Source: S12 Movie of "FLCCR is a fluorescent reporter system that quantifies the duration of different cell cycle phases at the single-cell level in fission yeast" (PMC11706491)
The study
The authors build a four-marker reporter strain of Schizosaccharomyces pombe to time cell cycle phases in single, unsynchronised cells, and use it to test whether the MAP kinase Sty1 affects the cell cycle in unstressed conditions.

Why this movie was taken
It is a control for chemical inhibition of Sty1. These reporter cells carry normal sty1, not the analog-sensitive allele (sty1-as). They were pre-treated overnight with 10 µM 3-MB-PP1, an ATP analog that inhibits Sty1-as, and kept in it during filming in minimal medium (EMM) at 30°C. Magenta: mCherry-Pcn1 (nuclear; punctate in S phase) and mCherry-RitC (cell membrane). Cyan: Sid2-GFP (spindle pole body and division site). Green: SynCut3-mTagBFP2 (nuclear in mitosis, otherwise cytoplasmic). Single merged panel; Airyscan confocal maximum projection of 5 slices over 3 µm; one frame every 3 min for 10 h (printed clock reads as h:min). Scale bar 10 µm.

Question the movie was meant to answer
How do cells with normal Sty1 grow and progress through the cell cycle in the presence of the inhibitor, and how long does each phase last?

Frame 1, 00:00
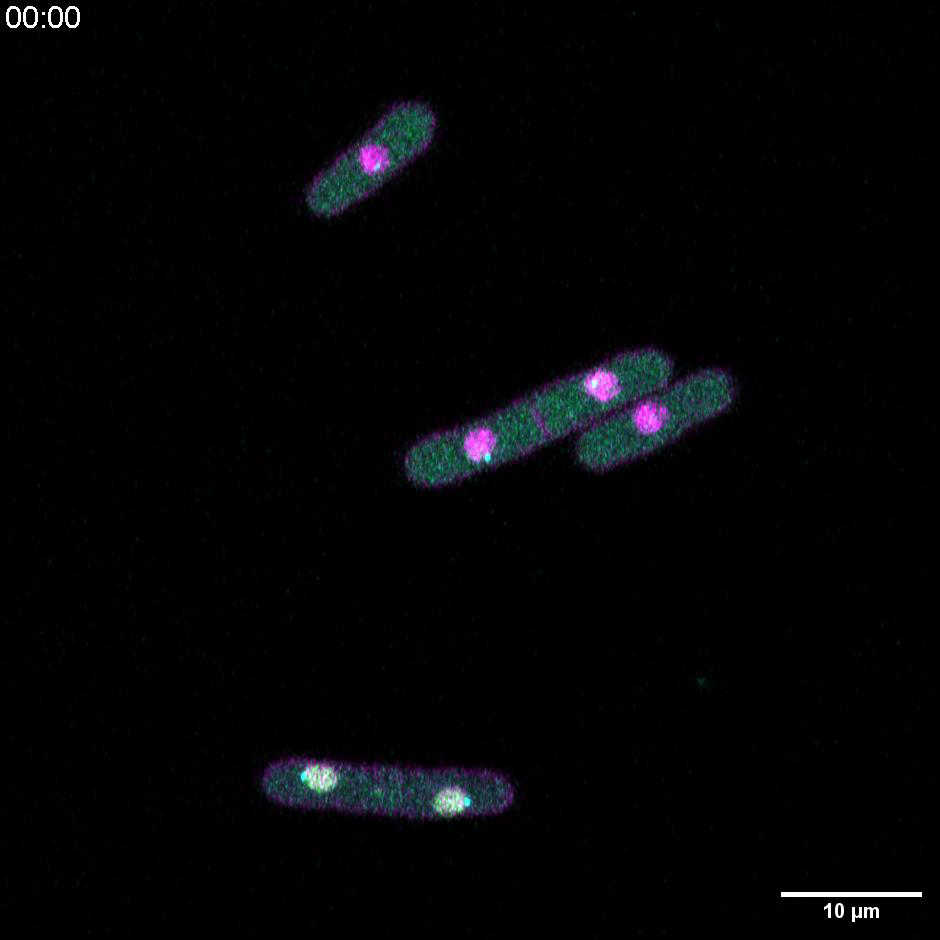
The system is a small, unsynchronised population of fission yeast, rods that grow at their tips and divide at the middle. In this species G2 normally takes up most of the cycle, mitosis is brief, and the next S phase usually overlaps with septation, so newborn cells are often already in G2. Cdk1 drives mitotic entry and, when active, sends SynCut3 into the nucleus. Sid2, the kinase that helps trigger cytokinesis, sits on spindle pole bodies and moves to the division site late in mitosis. Pcn1 forms foci at replication sites, and RitC outlines the membrane. Sty1 can link stress and nutrient signals to mitotic commitment. Normal Sty1 should be insensitive to 3-MB-PP1, so this movie tests whether the drug itself disturbs the cycle.

The four starting cells or pairs are at different stages. The lowest cell is in late anaphase: its two nuclei are far apart and still hold SynCut3, with Sid2 on the outward-facing poles and no clear septal membrane. The central pair has left mitosis, since SynCut3 is cytoplasmic and a RitC-marked membrane separates the daughters; whether they are in S phase is unclear from Pcn1. The two shorter cells, about 12 µm, each have one nucleus and cytoplasmic SynCut3, so they are in interphase, probably G2.

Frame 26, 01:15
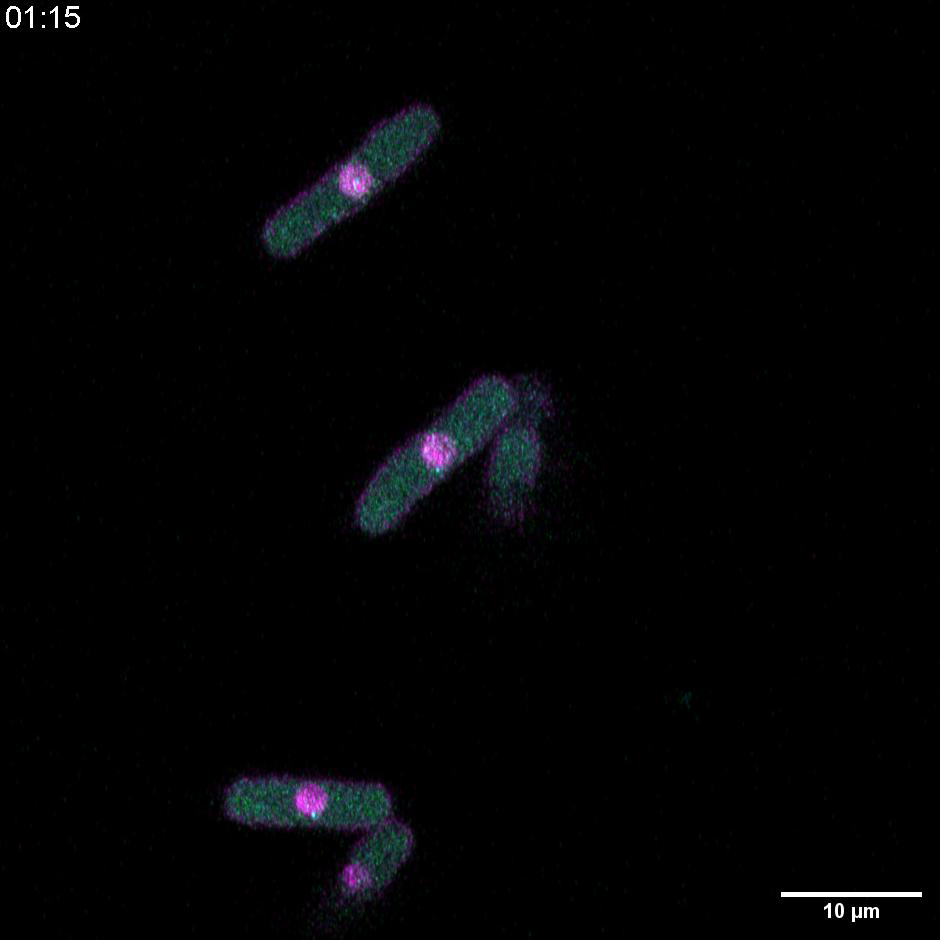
The lowest cell completes mitotic exit and cytokinesis. Sid2 spans its division site from 00:03, and by 00:12 SynCut3 is leaving its two nuclei, as expected when Cdk1 activity falls. By 00:24 most Sid2 has left that site and a RitC-marked membrane divides the cell; the daughters hinge apart between 00:39 and 00:51, once the septum has presumably been digested. S phase probably overlaps these steps: Pcn1 in the better-placed nucleus is bright and packed into one part of it from 00:06, turns patchy around 00:30 and is even by about 00:36. Nucleolar exclusion after mitosis could explain part of the packing, so this only suggests replication.

The central pair had already separated by 00:03. Two cells beside its remaining in-focus daughter tilt out of the optical slices, so their fading markers do not mean death or protein loss.

The uppermost cell grows from about 12 to 15 µm, supporting the earlier G2 call. Its nucleus now looks slightly richer in SynCut3, possibly the start of mitotic entry. Growth and division clearly continue in 3-MB-PP1, though subtle delays cannot be judged yet.

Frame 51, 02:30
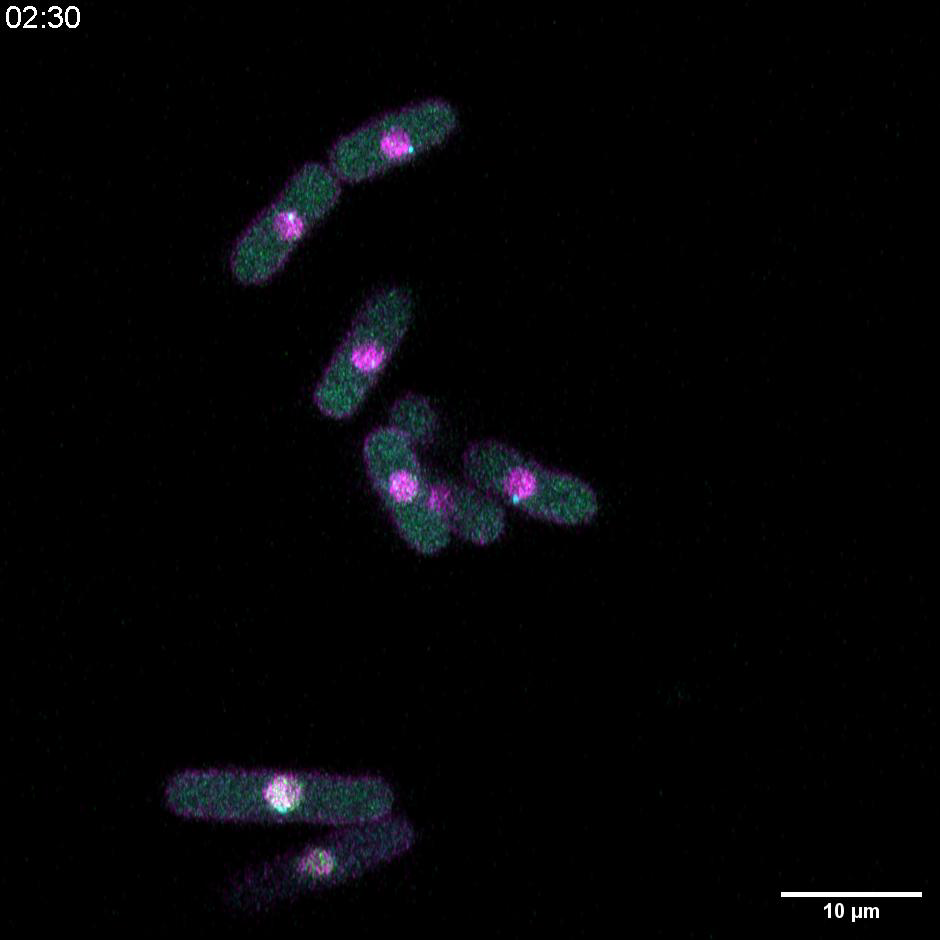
The uppermost and central cells pass from mitotic entry to separated daughters, in the same order as the first division. High Cdk1 activity draws SynCut3 into the uppermost nucleus by 01:27, confirming that its faint rise at 01:15 was mitotic entry. Its nuclei have divided by 01:39, while the central nucleus is only stretching between two Sid2-marked poles. By 01:54 Sid2 spans both division sites and SynCut3 is leaving the nuclei, as Cdk1 activity presumably falls; by 02:06 SynCut3 is cytoplasmic and RitC marks new membrane across the middle. Nuclear SynCut3 therefore lasts roughly 30–45 min. In both uppermost daughters Pcn1 is bright and packed into part of the nucleus by about 01:57, then breaks into patches at 02:15–02:27 as they separate, a sequence that probably reports S phase.

A tilted neighbour also shows mitotic SynCut3 at 01:39, so it is alive and cycling.

The lowest sisters, born near the start, both have nuclear SynCut3 at 02:30; the better-focused one grew from about 12 to 16 µm. Roughly 2 h between septation and mitotic entry, with sisters nearly synchronous, suggests 3-MB-PP1 causes no gross G2 delay.

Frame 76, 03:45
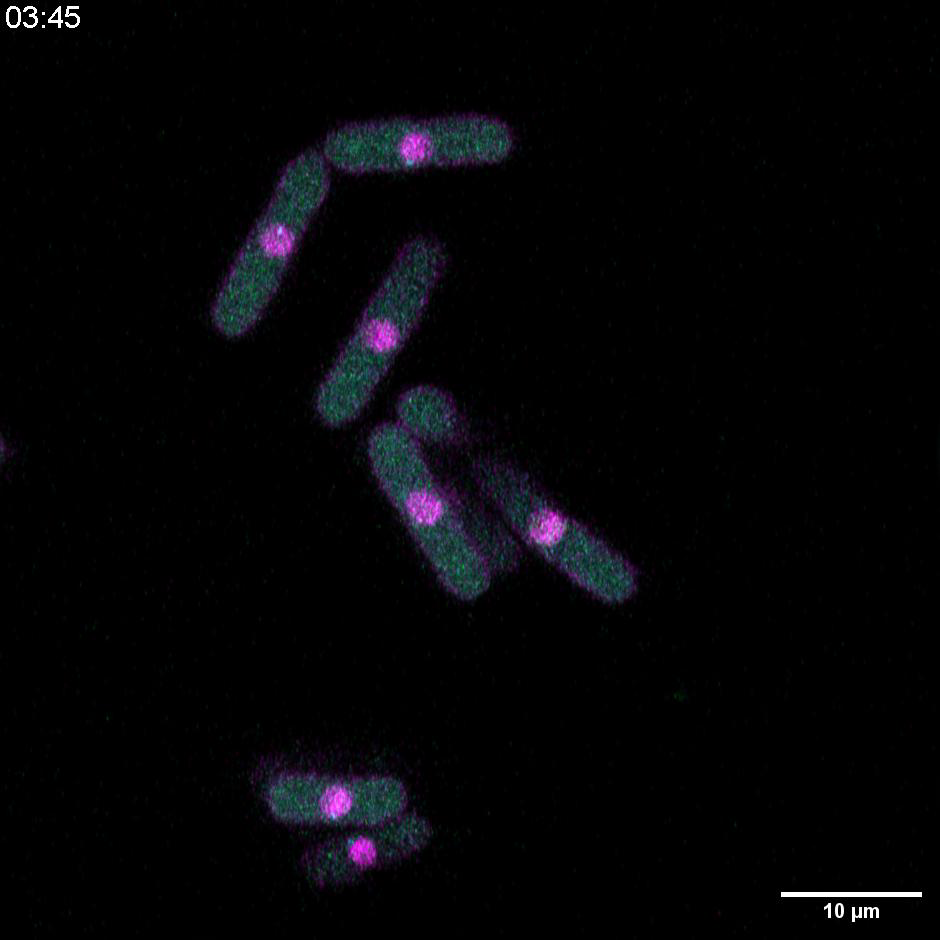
The lowest sisters finish a second division, so their lineage has gone from one mitosis to the next in the inhibitor. The fainter sister is about 12 min ahead: at 02:42 its nuclei are already apart and Sid2 is at its division site, while its sister's nucleus is only stretching between two Sid2-marked poles. The sister reaches the same Sid2 stage by 02:54. Its SynCut3 has mostly left the nuclei by 03:06, and RitC marks the septal membrane at 03:21. By 03:33 the daughters have evidently separated; one in-focus newborn, about 10 µm long, remains from each division, the others having probably tilted away. In the better-focused newborn Pcn1 is packed into half the nucleus until about 03:15, then shows bright patches, one at the nuclear edge, until 03:27, so it is probably finishing S phase.

The uppermost daughters lengthen from about 10 to 13–14 µm with cytoplasmic SynCut3, fitting G2 growth about 1 h 40 min after septation. The tilted cell beside the central group, about 15 µm long, now has a slightly SynCut3-richer nucleus, possibly the start of mitotic entry. Nothing suggests a drug-induced block.

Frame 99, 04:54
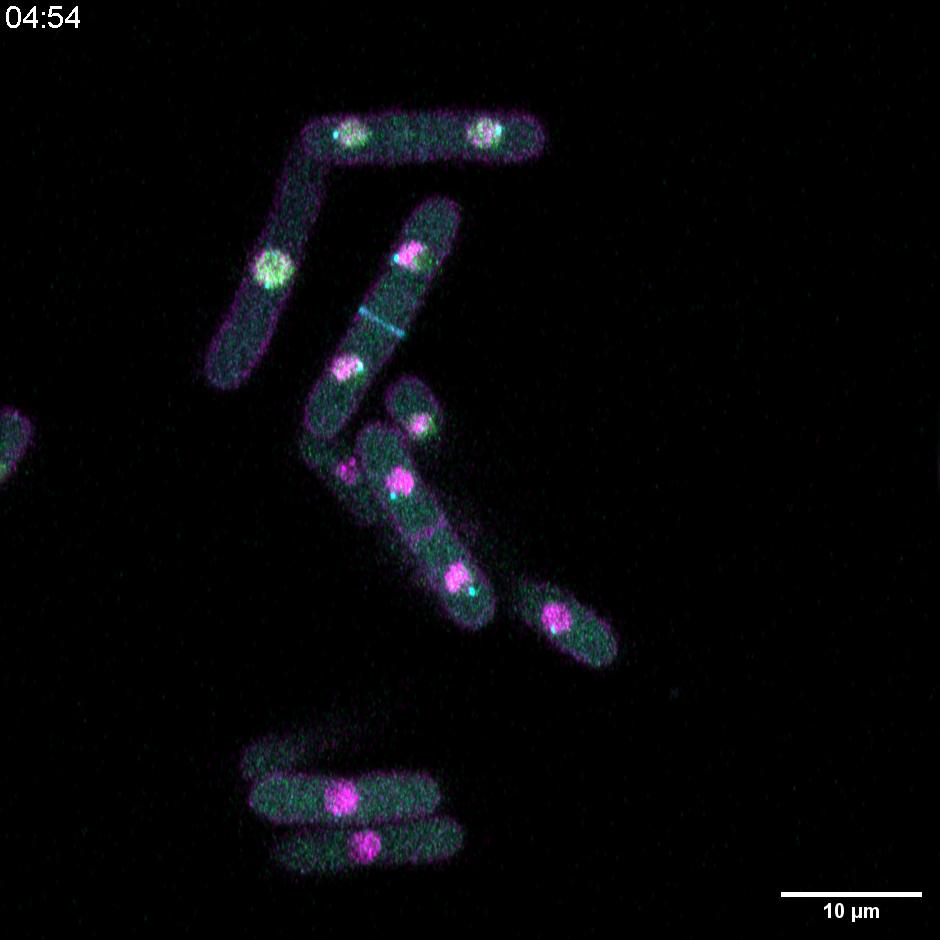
At least six cells run through or enter mitosis, so the drug-treated lineages keep cycling. The tilted cell leads, confirming the mitotic entry suspected at 03:45: SynCut3 is strongly nuclear by 03:54, Sid2 marks the division site by 04:09, and a daughter about 9 µm long has separated by 04:54. In the lower central cell SynCut3 is bright at 04:18, the nuclei are far apart at 04:30, Sid2 spans the middle at 04:42 and RitC marks the septal membrane at 04:54. The upper central cell runs about 15–18 min later, and a small tilted cell between the two shows a SynCut3-filled nucleus from about 04:45.

One uppermost sister reaches late anaphase at about 17 µm while the other's undivided nucleus has just filled with SynCut3. Anaphase thus recurs after about 3 h 15 min in this lineage, again with nearly synchronous sisters.

A partly out-of-focus cell at the central group's edge has distinct Pcn1 foci at 04:54, probably S phase. The lowest cells grow to about 13 µm with cytoplasmic SynCut3, fitting G2.

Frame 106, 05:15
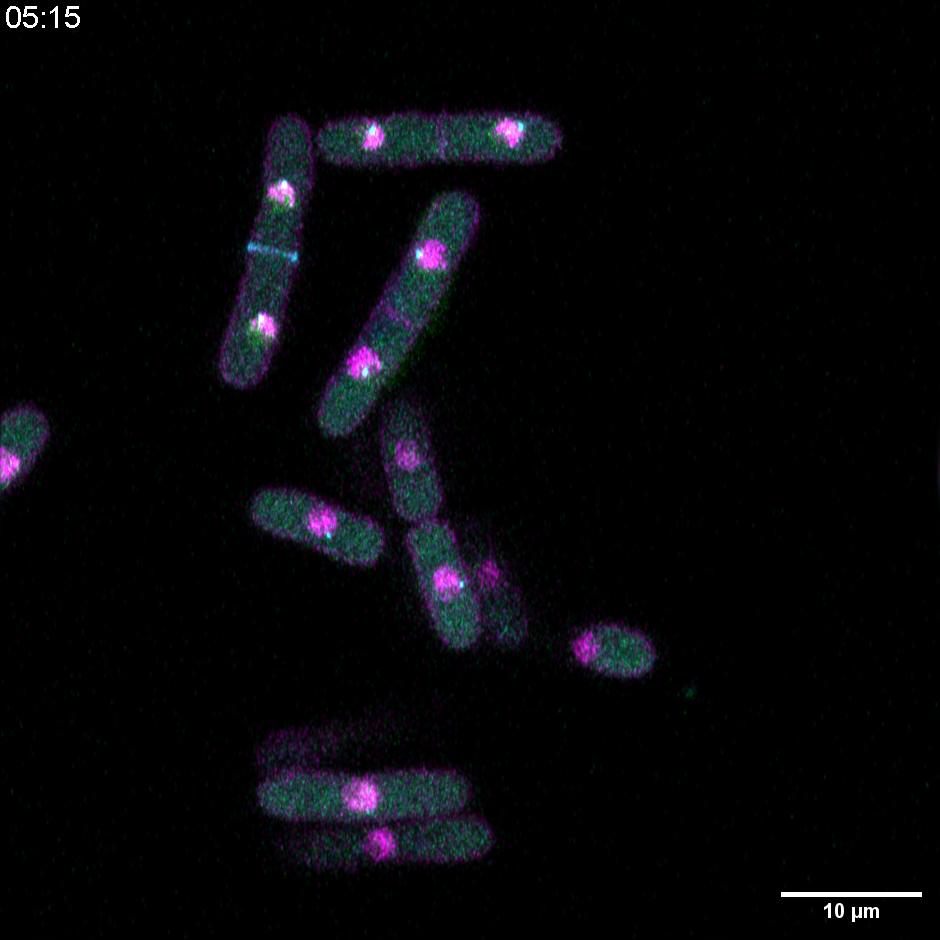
The uppermost sisters pass through anaphase and mitotic exit about 12 min apart. In the later one, the spindle stretches the SynCut3-filled nucleus at 05:00 and has driven its two nuclei nearly 10 µm apart by 05:06. Sid2 reaches the division site by 05:09 and is strong there at 05:15, while SynCut3 is leaving the nuclei, presumably as Cdk1 activity falls. The earlier sister has faint Sid2 there at 04:57, loses it by 05:12 and has a RitC-marked septal membrane at 05:15.

The upper central cell loses division-site Sid2 by 05:06 and then shows its own RitC-marked partition. The lower central daughters hinge apart between 05:00 and 05:06, roughly 25–30 min after Sid2 reached the middle. At that moment Pcn1 in their nuclei changes from a bright, one-sided mass to separate patches, then evens out by about 05:12. Chromatin-bound Pcn1 giving way to a few late-replicating sites would look like this, so S phase probably ends around daughter separation. Earlier work likewise places the end of S phase at cytokinesis in this yeast (PMC3046126).

The better-focused lowest cell reaches about 15 µm, with perhaps slightly more nuclear SynCut3, so it may be nearing mitosis. Cytokinesis proceeds without an obvious block in 3-MB-PP1.

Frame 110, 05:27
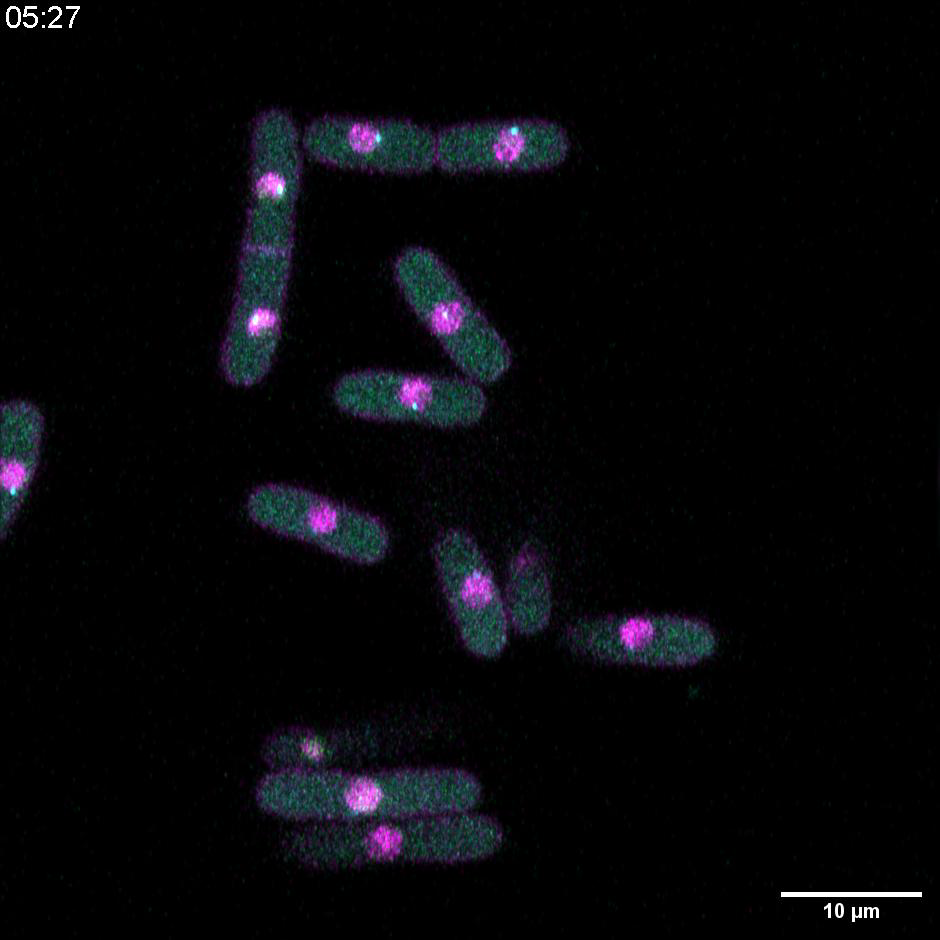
The two later divisions move through cytokinesis at a pace close to that of their relatives. The upper central cell's daughters hinge apart by 05:18, once septum digestion has presumably freed their new ends, roughly 25–30 min after Sid2 reached the middle. That matches the lower central pair.

In the later uppermost sister, Sid2 weakens from 05:21 and has left the division site by 05:27. RitC marks the new membrane there and SynCut3 is now mostly cytoplasmic, so Sid2 stayed about 15 min. The earlier sister's daughters still touch, but their new ends are rounding up. Pcn1 follows each cell's own division: it turns from a compact mass to bright patches in the upper central and earlier uppermost daughters from about 05:18–05:24, while it is still compact in the later uppermost sister. That order fits late S phase in the first group and early S phase in the second.

In the lowest group, a tilted cell has a small SynCut3-rich nucleus near one end, with Sid2 beside it at 05:18. It is probably in anaphase, with its partner nucleus out of focus. Its better-focused neighbour, now nearly 16 µm long, retains modest nuclear SynCut3, so mitotic entry looks likely. Nothing suggests a drug-induced block.

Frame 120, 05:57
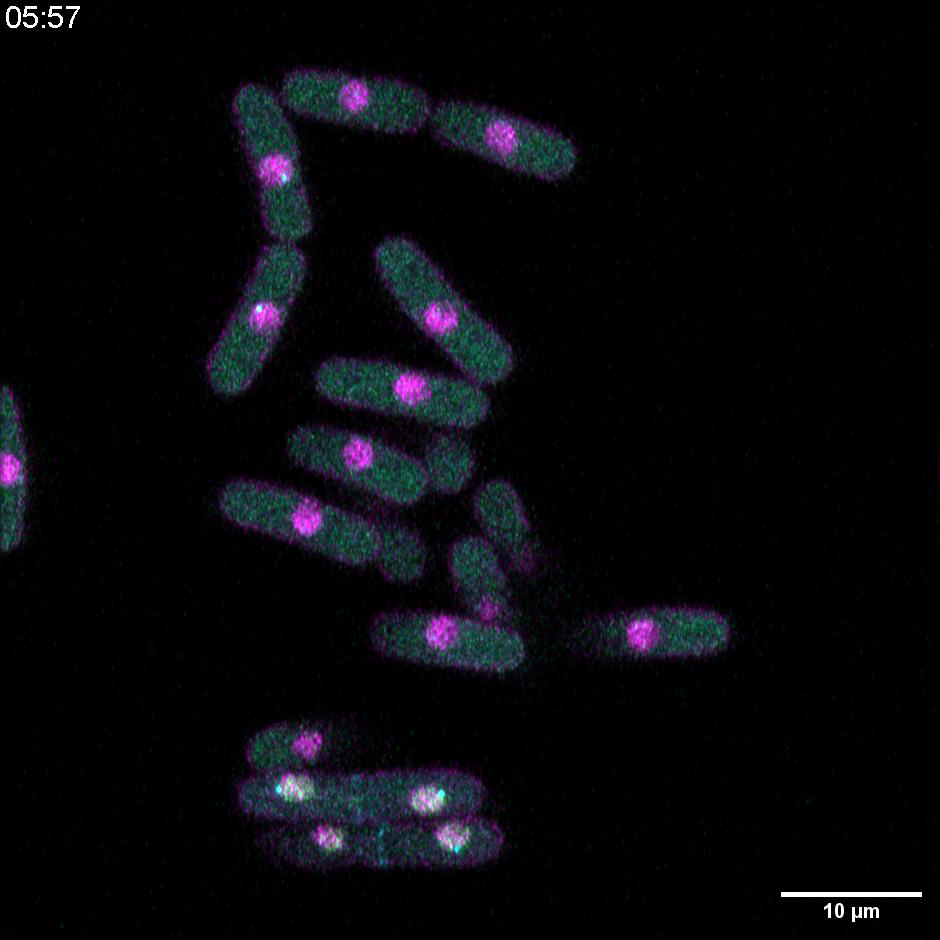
The lowest group goes through mitosis, so these lineages too reach another division in 3-MB-PP1. In the better-focused cell, the faint nuclear SynCut3 seen since 05:15 proves to be a slow lead-in: it becomes strong only by 05:39–05:42, presumably as Cdk1 becomes fully active. Division is then quick. The spindle stretches the nucleus between two Sid2-marked poles by 05:51 and has driven the two nuclei over 9 µm apart by 05:57. Its lower neighbour gains nuclear SynCut3 later but divides first, with separate nuclei at 05:51 and Sid2 at the division site by 05:57. Anaphase recurs after about 3 h 10 min, close to the uppermost lineage.

The tilted cell's nucleus loses SynCut3 by 05:36, and its partner and a septal membrane come into view by 05:39–05:45, confirming the earlier anaphase call.

Both uppermost pairs hinge apart, by 05:33 and 05:42, roughly 33 min after Sid2 arrival in the later pair. In that pair Pcn1 stays compact until about 05:30, breaks into bright patches, some at the nuclear edge, and is even by about 05:50, so S phase probably ends near separation here too. Central cells lengthen with cytoplasmic SynCut3, fitting G2.

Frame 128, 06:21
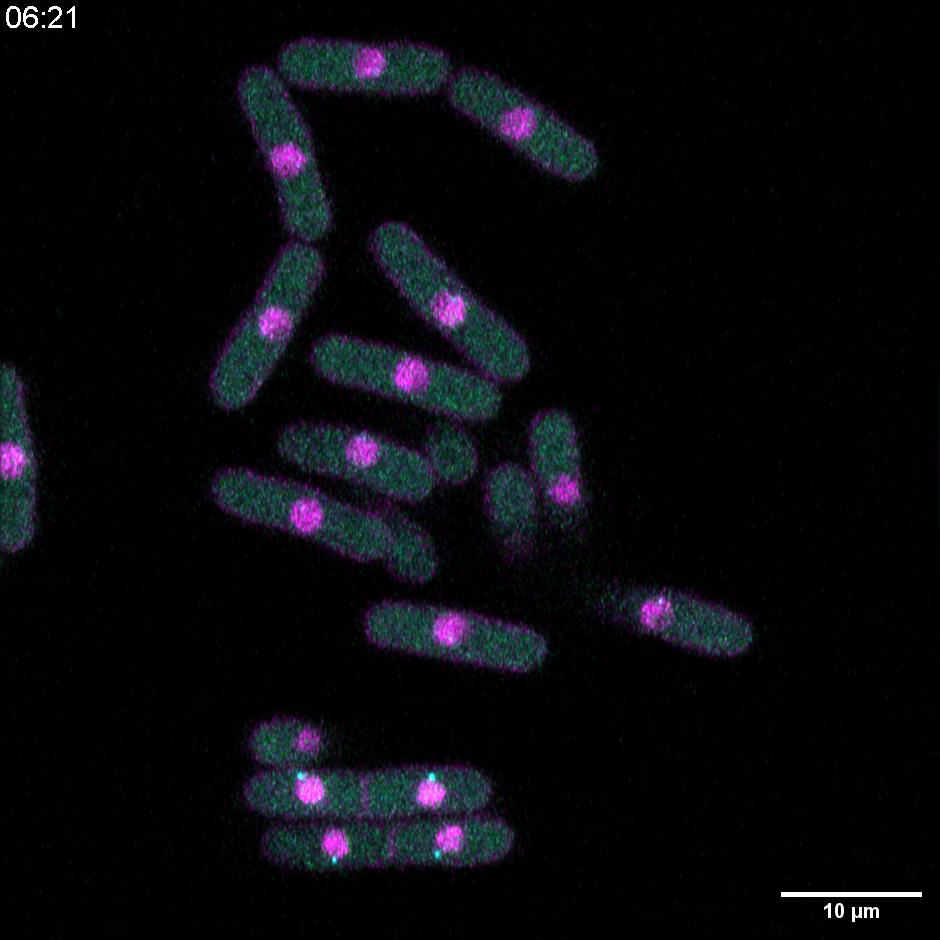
The lowest pair completes mitotic exit and enters septation, again with no sign of arrest in 3-MB-PP1. In the better-focused cell, Sid2 spans the middle by 06:00, peaks around 06:06 while both nuclei still hold SynCut3, weakens by 06:12 and is gone by 06:18. SynCut3 leaves over the last part of that window, as expected once Cdk1 activity falls. The lower neighbour keeps its few minutes' lead, losing nuclear SynCut3 by about 06:09 and division-site Sid2 by 06:12. Sid2 thus stays roughly 15 min, as in the later uppermost sister. By 06:21 RitC marks membrane across both cells, while Sid2 remains on the spindle pole bodies. The sister nuclei sit slightly closer together than at 05:57, probably because the anaphase spindle has disassembled.

The uppermost cells grow to about 12–13 µm and the longest central cell to nearly 15 µm, all with cytoplasmic SynCut3. Their Pcn1 is now spread evenly through the nucleus with no patches, so replication has probably finished and they are in G2.

